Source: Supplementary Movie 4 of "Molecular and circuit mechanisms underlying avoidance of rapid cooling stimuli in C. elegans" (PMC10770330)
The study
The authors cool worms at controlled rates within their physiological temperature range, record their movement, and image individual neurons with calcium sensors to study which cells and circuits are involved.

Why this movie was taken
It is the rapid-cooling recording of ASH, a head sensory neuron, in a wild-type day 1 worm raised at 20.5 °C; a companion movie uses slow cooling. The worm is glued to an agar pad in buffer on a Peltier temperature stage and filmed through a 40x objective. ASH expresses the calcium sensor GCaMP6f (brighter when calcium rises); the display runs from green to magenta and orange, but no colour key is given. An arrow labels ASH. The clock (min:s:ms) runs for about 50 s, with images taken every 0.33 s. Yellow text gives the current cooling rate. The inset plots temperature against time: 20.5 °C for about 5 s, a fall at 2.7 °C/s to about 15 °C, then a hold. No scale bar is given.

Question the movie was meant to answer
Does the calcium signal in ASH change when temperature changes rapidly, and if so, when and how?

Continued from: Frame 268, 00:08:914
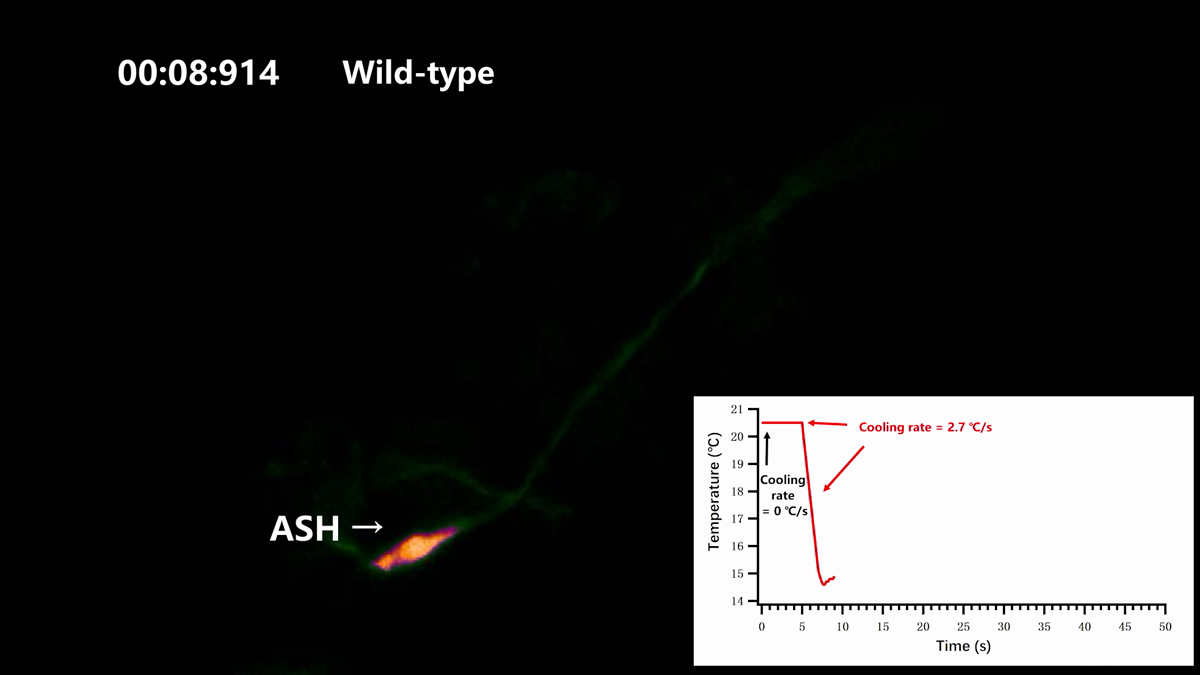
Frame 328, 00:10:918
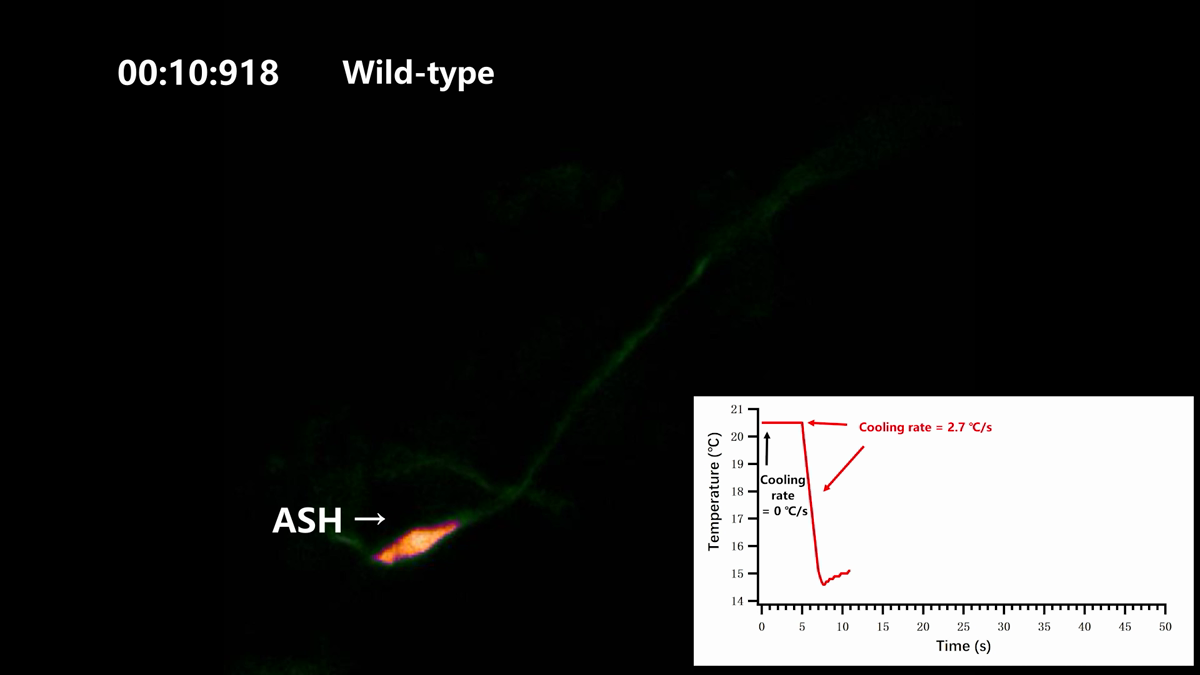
ASH calcium climbs to a plateau about four seconds after the main temperature fall. GCaMP6f goes on rising until a little over 10 s, then levels off, with the whole cell body roughly 45% above its level just before the rise on the display scale. The narrow waist near the rear end fills in and the dendrite brightens modestly, while the probable nerve-ring processes change little. The ends hold less sensor and cross a given display level later than the centre, so their later filling need not mean that calcium spreads outward.

The stage rewarms by only a few tenths of a degree, to about 15.1 °C, so ASH calcium keeps rising while the stage is no longer cooling. Simple tissue lag becomes a weaker explanation for the continued rise. More likely, depolarisation triggered by the fall or maintained by the cold, in ASH or through its inputs, keeps calcium entry ahead of clearance. The thinner, dimmer ends level off together with the centre, so the plateau probably means that clearance is catching up and not that the display has reached its limit.

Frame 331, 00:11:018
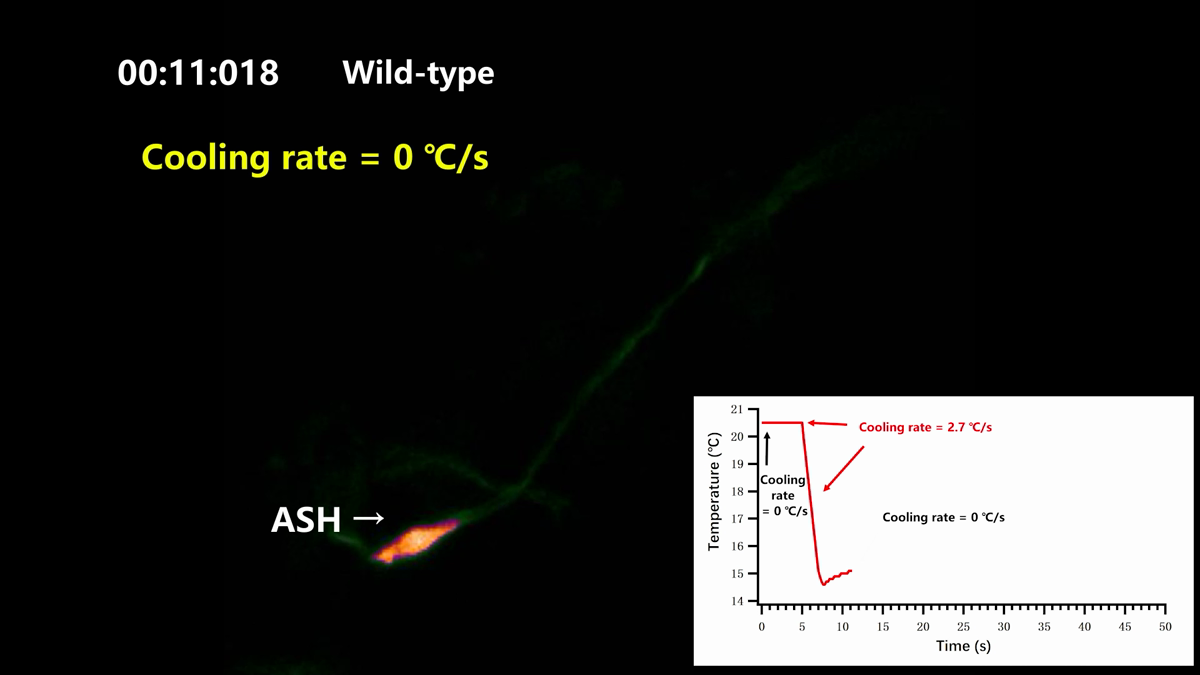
ASH still holds its raised calcium as the stage is labelled as no longer cooling, at about 15.1 °C. GCaMP6f in the cell body differs from 0.1 s earlier only by small changes at the centre and rear waist, within the usual flicker, and the dendrite and nerve-ring processes are unchanged. The gap is shorter than one imaging interval, so this cannot show whether calcium has peaked.

The zero-rate label appears about four seconds after the steep fall ended, so it does not mark a new stimulus. What matters is that ASH calcium is high while the stage is almost steady, so the signal does not simply track the instantaneous cooling rate. A response triggered by the fall could still persist through slow calcium clearance or continuing depolarisation. If calcium now declines with the stage near 15 °C, that would point to a transient or adapting response; a lasting plateau would fit continuing drive from the cold.

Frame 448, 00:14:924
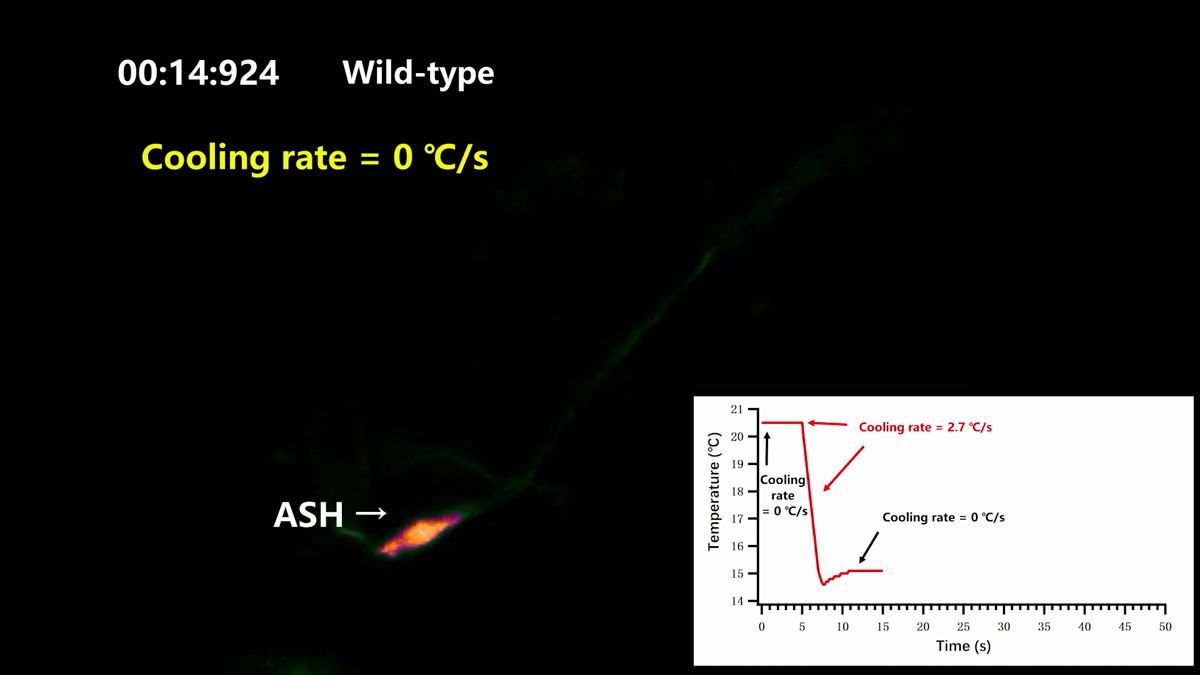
ASH calcium has passed its peak and is now falling, although the stage stays at about 15.1 °C. GCaMP6f in the cell body holds for about half a second, then falls steadily, losing around half of its rise in these four seconds. The tapered ends and rear waist drop first, probably because they hold less sensor, while the centre stays strong. The dendrite and nerve-ring processes fade over the same period, which fits falling calcium throughout the neuron, though a slight focus shift could add to it. ASH in the slow-cooling worm loses only a few per cent over the same clock times, so bleaching is unlikely to explain this fall.

The peak came about three to four seconds after the steep fall ended, and the decline is slower than the rise. Pumps and exchangers are probably now removing calcium faster than it enters, as the depolarising drive wanes. A decline in constant cold argues against a simple readout of absolute temperature and favours a delayed response to the change. Adaptation to cold, or an effect of the earlier slight rewarming, remains possible. Whether calcium returns fully to baseline is still open.

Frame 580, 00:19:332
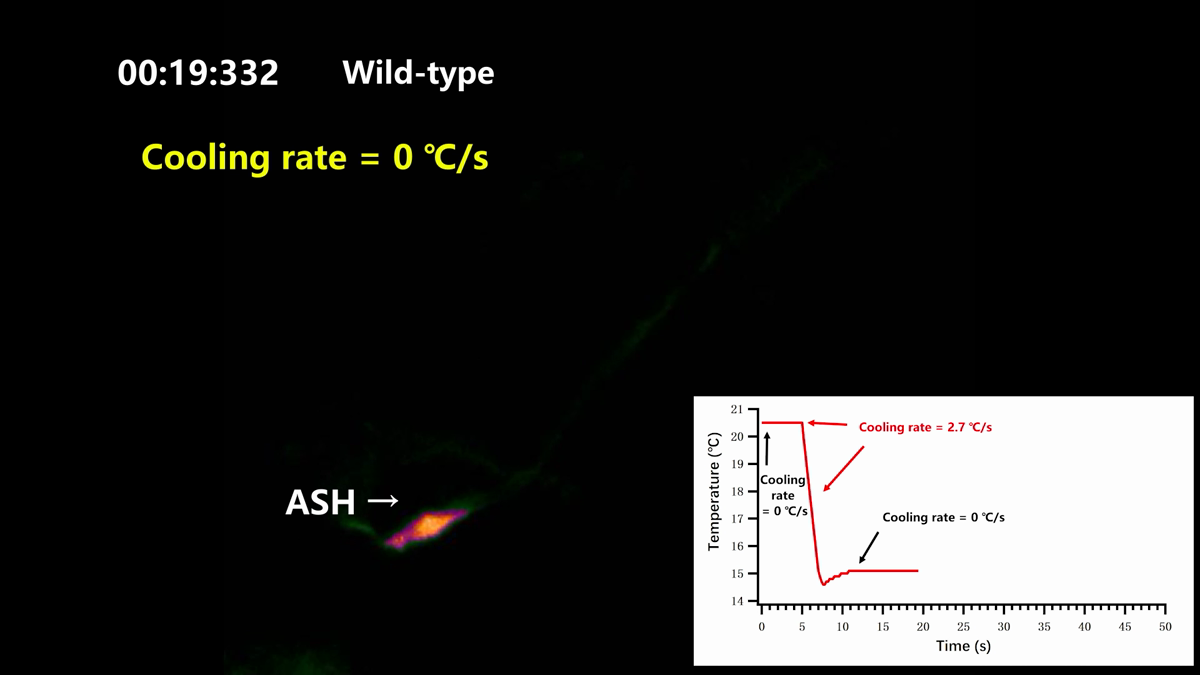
ASH keeps lowering its calcium through another four seconds at a steady 15.1 °C, about twelve seconds after the steep fall ended. GCaMP6f weakens gradually, without a second rise, and the whole-cell signal is now back to about its level just before the response, although the centre is still slightly brighter. The strong signal retreats from both tapered ends toward the centre, the pattern of the warm baseline. The dendrite has dimmed below its pre-cooling level while the short process behind the cell body, possibly the start of the axon, stays about as visible, so a focus change is probably adding to the dendrite's fading.

Some of this loss need not be calcium: ASH in the slow-cooling worm dims by up to about a tenth over the same clock times without having responded. Because the stage no longer changes, the decline strengthens the case against ASH simply reporting absolute cold, but cannot separate a delayed response to the fall from adaptation. GCaMP6f releases calcium with a half-time of about 0.3 s at 20 °C in vitro (PMC5138832), so a decay over many seconds probably reflects waning depolarisation with residual calcium entry, and perhaps pumps and exchangers slowed by the cold.

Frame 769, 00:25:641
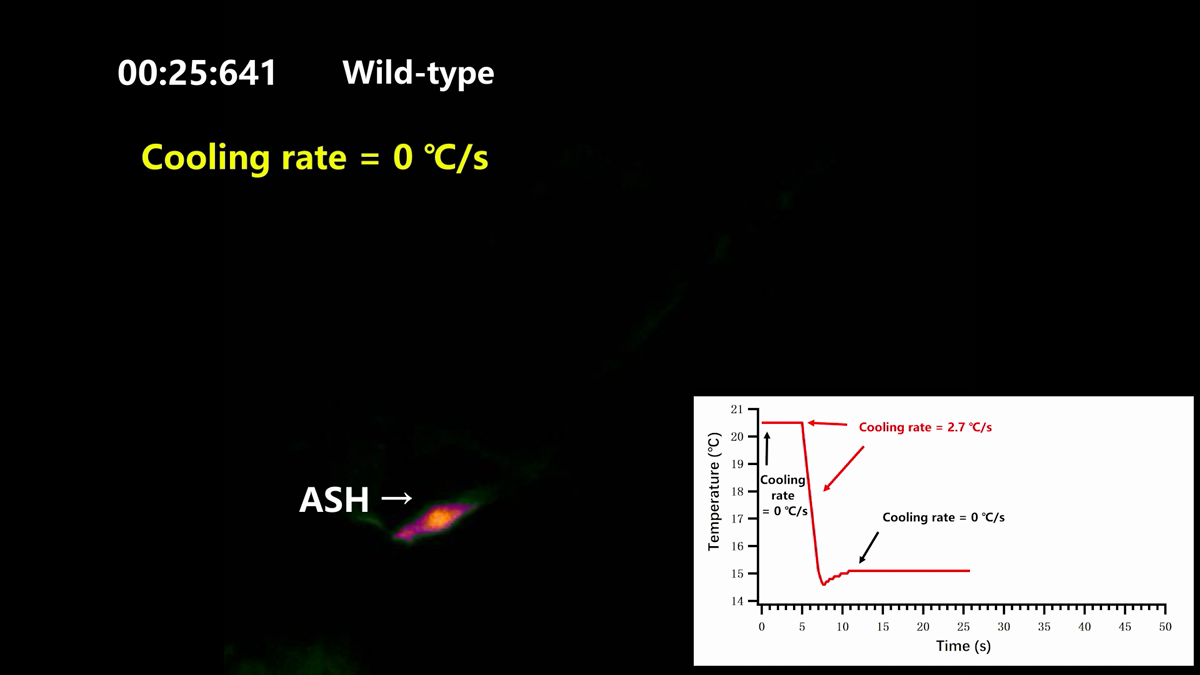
ASH shows no second calcium rise about 19 s after the steep fall ended, and its signal is now falling much more slowly, with the stage still at 15.1 °C. GCaMP6f in the cell body loses about a tenth of its baseline level over these six seconds, close to the rate at which it dimmed in the warm before cooling. The strong signal draws in around the centre and the tapered ends weaken. The slowing fits a neuron whose calcium response is largely over, with bleaching or focus drift supplying much of the remaining loss. A small residual elevation in the cold is still possible, because ASH in the slow-cooling worm, which never responded, has dimmed further by this time. Sustained cold has not re-excited ASH, which further supports a transient response.

The dendrite and probable nerve-ring processes fade more obviously than the cell body, and the neuron drifts slightly toward the dendrite's far end. A calcium fall confined to the neurites is possible, but a focus change is more likely.

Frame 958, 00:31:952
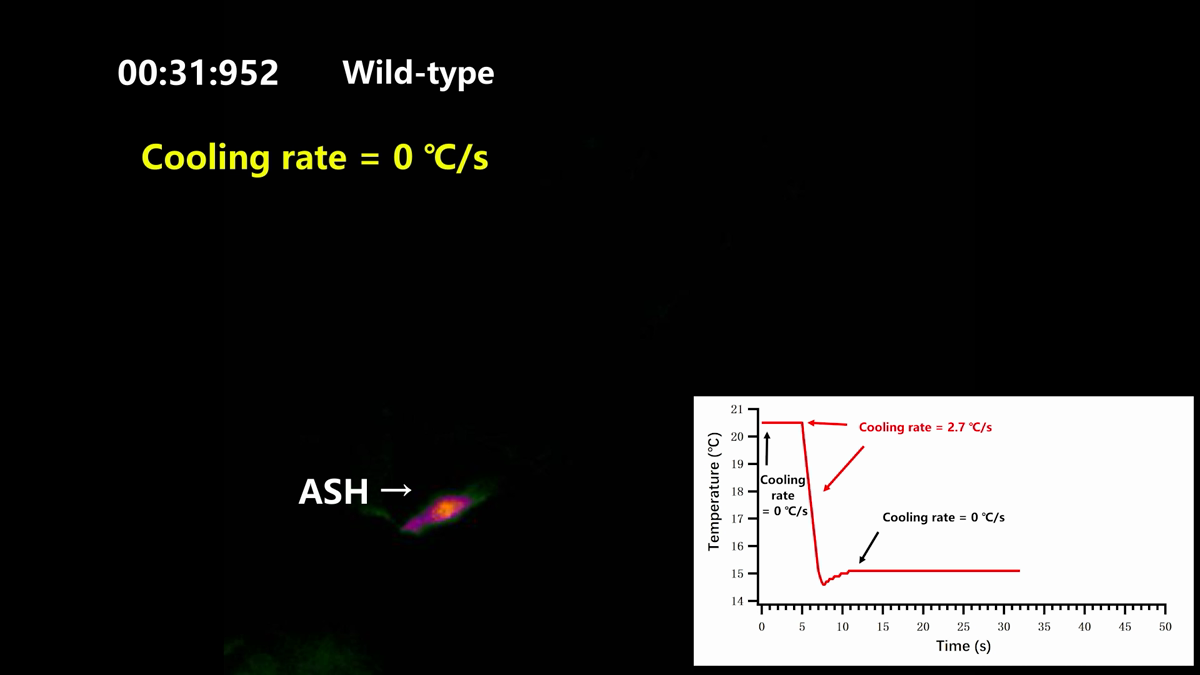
ASH loses more signal about 25 s after the steep fall ended, with the stage still at 15.1 °C. For the first four seconds GCaMP6f in the cell body goes on sinking slowly, then from about 29 to 30 s it falls distinctly faster: the strongest zone at the centre contracts and the rear end dims. There is no second rise, so ASH shows no renewed response to more than 20 s of steady cold, which again fits a transient triggered by the temperature change or one that adapts.

The faster loss is probably not calcium leaving ASH. No temperature change accompanies it, clearance and bleaching would both be expected to slow with time, and the dendrite and nerve-ring processes disappear at about the same moment, which points mainly to the cell moving out of focus. Slow bleaching probably adds to it. From here on, the fluorescence is a poor guide to the calcium level in ASH.

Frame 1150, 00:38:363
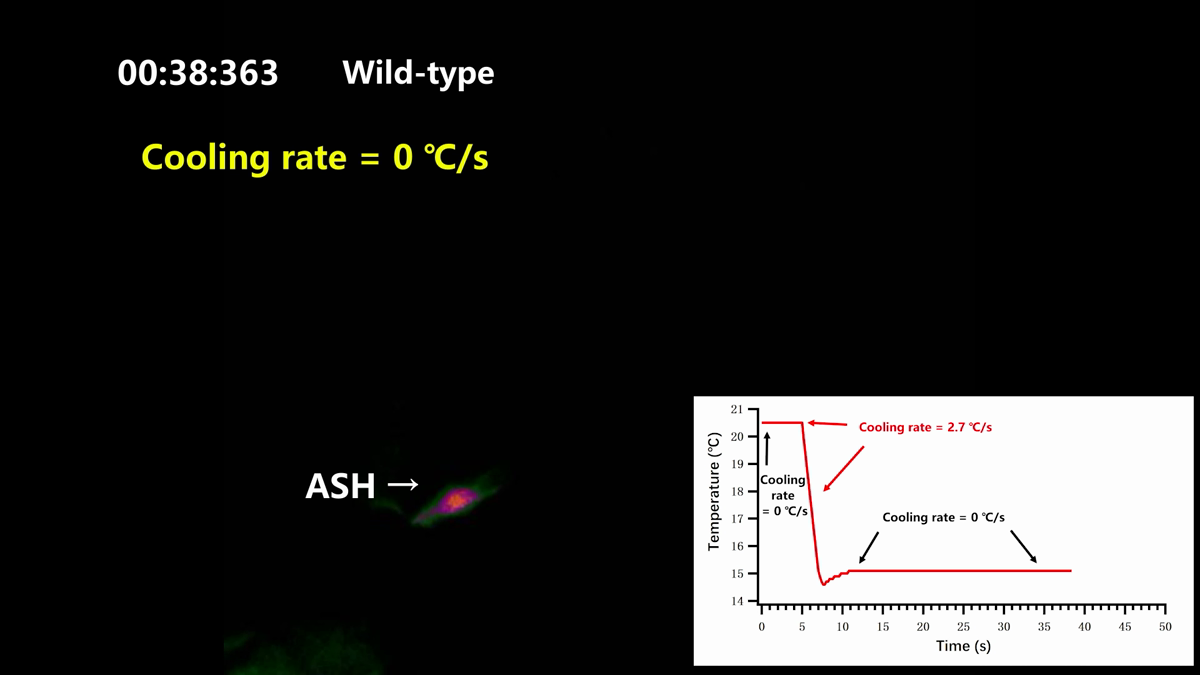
ASH loses still more GCaMP6f signal about 31 s after the steep fall ended, with the stage held at 15.1 °C, and shows no rebound. The loss is fast until about 36 s and then slows: the strong zone of the cell body shrinks toward its centre, the rear end drops to a weak level, and the centre itself dims. The whole-cell signal is now about half its warm level on the display scale.

Almost the same fraction has been lost by now in the slow-cooling worm, where ASH gave no calcium response. The loss therefore does not look like the tail of the response, and bleaching and focus drift are the likelier causes. Resting calcium entry reduced by the cold could contribute, since both worms are now near 15 °C, but both were already dimming while warm. The firmer conclusion is that steady cold does not sustain or restart the ASH response; whether calcium is back at its warm resting level cannot be judged from brightness alone.

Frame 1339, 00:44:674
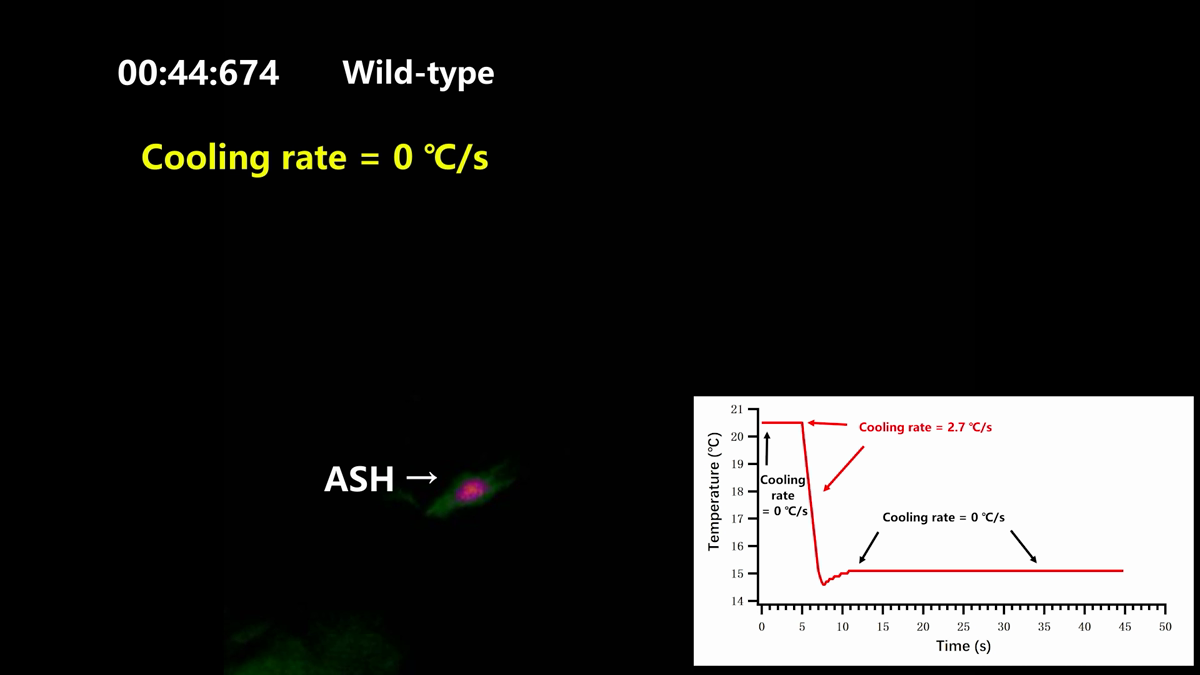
ASH shows no renewed calcium entry about 37 s after the steep fall ended, and its GCaMP6f signal keeps sinking slowly while the stage stays at 15.1 °C. The rear end of the cell body loses its remaining intermediate signal over the first two to three seconds. After that the strong zone shrinks little by little around a dimmer centre, with no rebound larger than the usual flicker. Sustained cold has therefore failed to re-excite the neuron for more than half a minute.

A loss this late and smooth does not look like the tail of the response, and ASH in the slow-cooling worm is sinking at a similar pace without having responded. Accumulated bleaching and a focus change during the continuing drift toward the dendrite's far end probably account for most of it. The fluorescent tissue at the edge of the field brightens as more of it moves into view, which argues against a general loss of illumination. It cannot exclude bleaching, because its signal may be autofluorescence and not GCaMP6f.

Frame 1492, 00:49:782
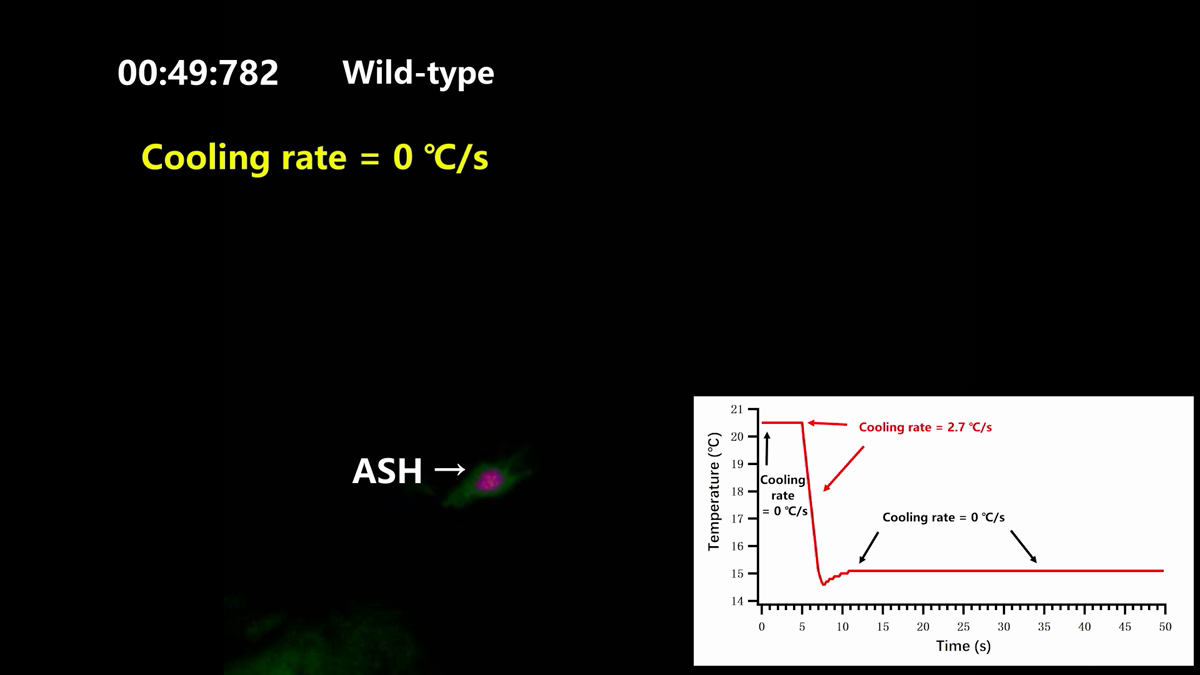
ASH ends the recording without a second calcium response, about 42 s after the steep fall ended, with the stage still at 15.1 °C. GCaMP6f in the centre of the cell body dims further and its strong zone shrinks slightly, with no rebound beyond flicker, while the shared drift continues. The tissue at the edge of the field moves further into view and does not dim, so bleaching or defocus of ASH remains the likelier cause of this late loss.

Over the whole movie, ASH had no transient in the warm, began to raise its calcium at the end of the rapid fall, peaked three to four seconds later and returned to about its pre-response level in steady cold by about 19 s. That fits a delayed, transient response to cooling, or one that adapts to cold. ASH in the slow-cooling worm shows no comparable rise over a similar temperature drop but dims to a similar final level, which supports a dependence on rate and marks the late dimming as mostly unrelated to the response. One worm for each rate cannot prove this, and whether ASH itself senses the change needs tests with its synaptic inputs blocked.

